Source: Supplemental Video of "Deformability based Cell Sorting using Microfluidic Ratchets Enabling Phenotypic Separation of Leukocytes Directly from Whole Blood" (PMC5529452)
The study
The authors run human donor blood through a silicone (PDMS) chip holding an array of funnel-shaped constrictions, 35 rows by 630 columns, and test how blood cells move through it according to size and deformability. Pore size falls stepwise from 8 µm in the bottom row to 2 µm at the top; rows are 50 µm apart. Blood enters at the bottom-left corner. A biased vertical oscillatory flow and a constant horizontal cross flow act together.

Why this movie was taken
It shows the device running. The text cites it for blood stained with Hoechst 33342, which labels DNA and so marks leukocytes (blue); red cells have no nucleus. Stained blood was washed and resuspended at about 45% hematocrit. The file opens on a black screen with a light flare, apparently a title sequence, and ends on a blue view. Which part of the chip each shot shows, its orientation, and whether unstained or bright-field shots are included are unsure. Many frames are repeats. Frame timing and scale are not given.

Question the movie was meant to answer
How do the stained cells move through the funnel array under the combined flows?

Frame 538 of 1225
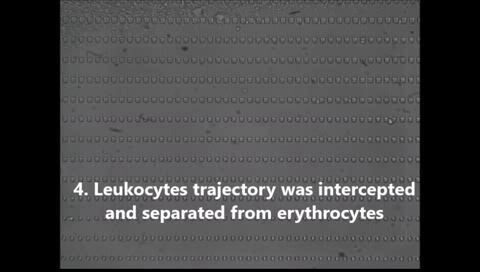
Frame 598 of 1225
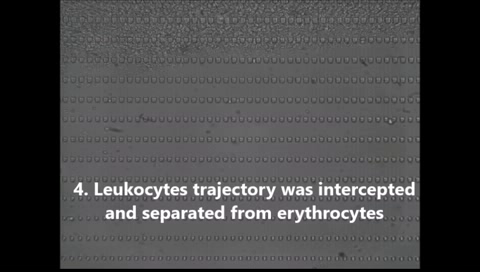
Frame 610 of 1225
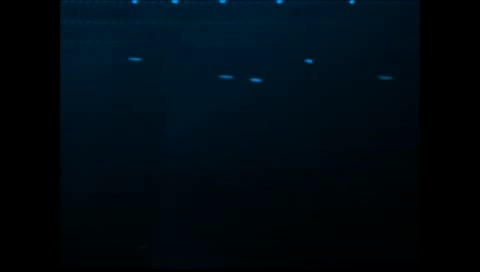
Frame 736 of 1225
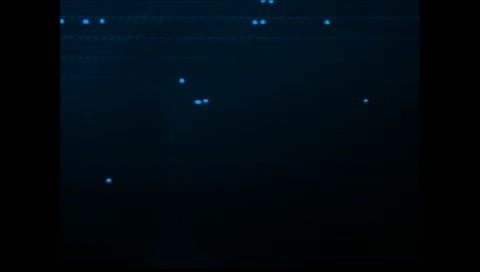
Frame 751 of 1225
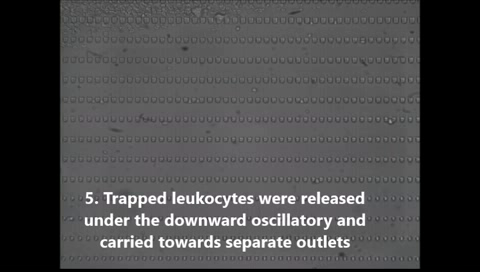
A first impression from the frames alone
Red cells go back down several rows in one stroke, while leukocytes drop by less than about one row. The crowded red cell edge descends about 2.5 to 3.5 rows (538-598, 751-775). Released leukocytes drop by only a third to somewhat over half a row and run along the funnels beneath (610, 661-736). A working ratchet should resist return through the taper. The contrast suggests that red cells are barely rectified and mostly follow net fluid displacement, while leukocytes are rectified strongly. Sorting may therefore rest on resistance to return as well as on where cells stop climbing. The views are not simultaneous and the stroke size may differ, so this is inference.

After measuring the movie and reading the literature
Falling blood edge is mostly sideways drift
The red cell stream seems to fall about three rows in one downward stroke, but in both strokes filmed most of that looks like a slanted stream sliding sideways; the part left over is about one row, near the 0.7 row that white cells fall, though no single red cell could be followed.

The deciding test, following single red cells through a stroke beside passive beads, cannot be run here: only every third frame is decoded, and patch correlation failed 3 of 6 controls. What follows rests on the edge of the crowd.

The reader compared two falls. Both exist. In 2 of 2 bright-field strokes, with the stage still, the crowd's lower edge fell about three rows at a fixed column. In one Hoechst stroke, none of 7 tracked leukocytes fell a full row; the 4 seen throughout a fall dropped 0.7-0.75 row, and one fell only 2.5 px.

They are not the same quantity. The stream slants up to the right, and cells move right at about 18 px per frame (10 isolated cells, range 12.7-22.5). A slanted edge sliding sideways falls at any fixed column even if no cell falls, and the gaps between rows do fill from the left.

I therefore measured the fall over nine frames in fixed and moving windows. Fixed windows gave medians of 37 and 31 px, 42 of 58 falling at least 30 px. Windows moving at cell speed gave 11 and 7.5 px, 0 of 40 falling that far. The windows overlap and come from two strokes, so the counts are not independent. Fall over a full stroke would then be roughly one row, close to the leukocyte value.

Several results weigh against a complete dismissal. The residual depends on the assumed speed: 17 and 14.5 px at 0.7 of it, 25 and 20 px at half, none at 1.3. Edge tips run faster than isolated cells. Two thin leading layers seem to cross one row downwards, which would mean red cells slip back against the taper, whereas the Fig. 1C legend says deformable cells are prevented from returning. This stays open: layers were followed by eye, and newly arriving cells could mimic it.

Leukocyte behaviour matches the paper, which says cells at their limiting pore oscillate between two rows. Two of 7 reached the next row line, one standing still there; others turned with the flow. The drop is thus partly capped by the array and does not by itself show strong rectification. Net climb is expected anyway from 4 s up against 1 s down.

Stage shifts at 655-664 and 700-709 and a pan from 778 contaminate part of the stated range.

Verdict, for these two strokes: the edge fall is real as an image feature; the claim that red cells drop several rows, and the sorting argument built on it, is not supported. Rectification itself was not tested.

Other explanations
(1) Red cells truly fall 2.5-3.5 rows per stroke. Predicts at least about 25-30 px per 9 frames in the moving window; 0 of 40 windows reach 30 px at cell speed, 1 of 52 at 0.7, 8 of 58 at half speed. Needs red cells to move sideways at under half the speed of neighbouring isolated cells (slowest of 10: 0.7 of the mean). About 0.07.
(2) Red cells fall about one row and pass one row against the taper; leukocytes do not. For: a thin leading layer seems to go from y 52 to about 68 across row 59, and y 75 to about 88 across row 79 (2 layers followed by eye); residual fall in a check. Against: no single cell followed; fresh cells from the left mimic it; residual vanishes at 1.3 times speed. About 0.4, compatible with the best explanation.
(3) Leukocytes are stopped by the row beneath: 2 of 7 Hoechst tracks reach it, 1 is stationary there; others turn with the flow. Holds for some cells only.
(4) Stage motion: real in 655-664, 700-709 and from 778, absent in the two edge falls.
(5) Different strokes in the two views: reduced by using isolated bright-field cells in the same frames, but their identity as leukocytes is by size only.

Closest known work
PMC5529452 (opened; source): same device and mechanism, two-row leukocyte oscillation stated; no per-stroke displacement. Nearest other paper opened: PMC4873827 (passages): oscillatory sieving of beads and fixed cancer cells from blood; it measures how far 20 µm beads recede from a filter and finds displacement independent of particle size at a given flow speed. Same: recession under reverse flow. Differs: 70-230 Hz, symmetric use of pillars, no tapered array or red cell return. It cites McFaul, Lin and Ma 2012 (funnel ratchets, Lab Chip), which I could not open. PMC8303182 not opened (search opening only). Left as new: only the unproven one-row red cell return.

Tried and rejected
Patch correlation: failed 3 of 6 controls, not counted. Tip positions and advected edge points: threshold-dependent, few usable points, excess -2 to +11 px. First moving-window test: few windows; at full speed it gave 0 to about 0.5 row, and 0.9 row at 0.7 speed; one window was affected by the edge of the next gap above. It was replaced by the systematic version with counts, three thresholds and eight speeds, which leaves a larger residual than a check suggested. Hoechst track b (2.5 px fall) and bright-field cells with no fall (A2, B7) go against a uniform leukocyte drop; some are at the flow reversal or hold.

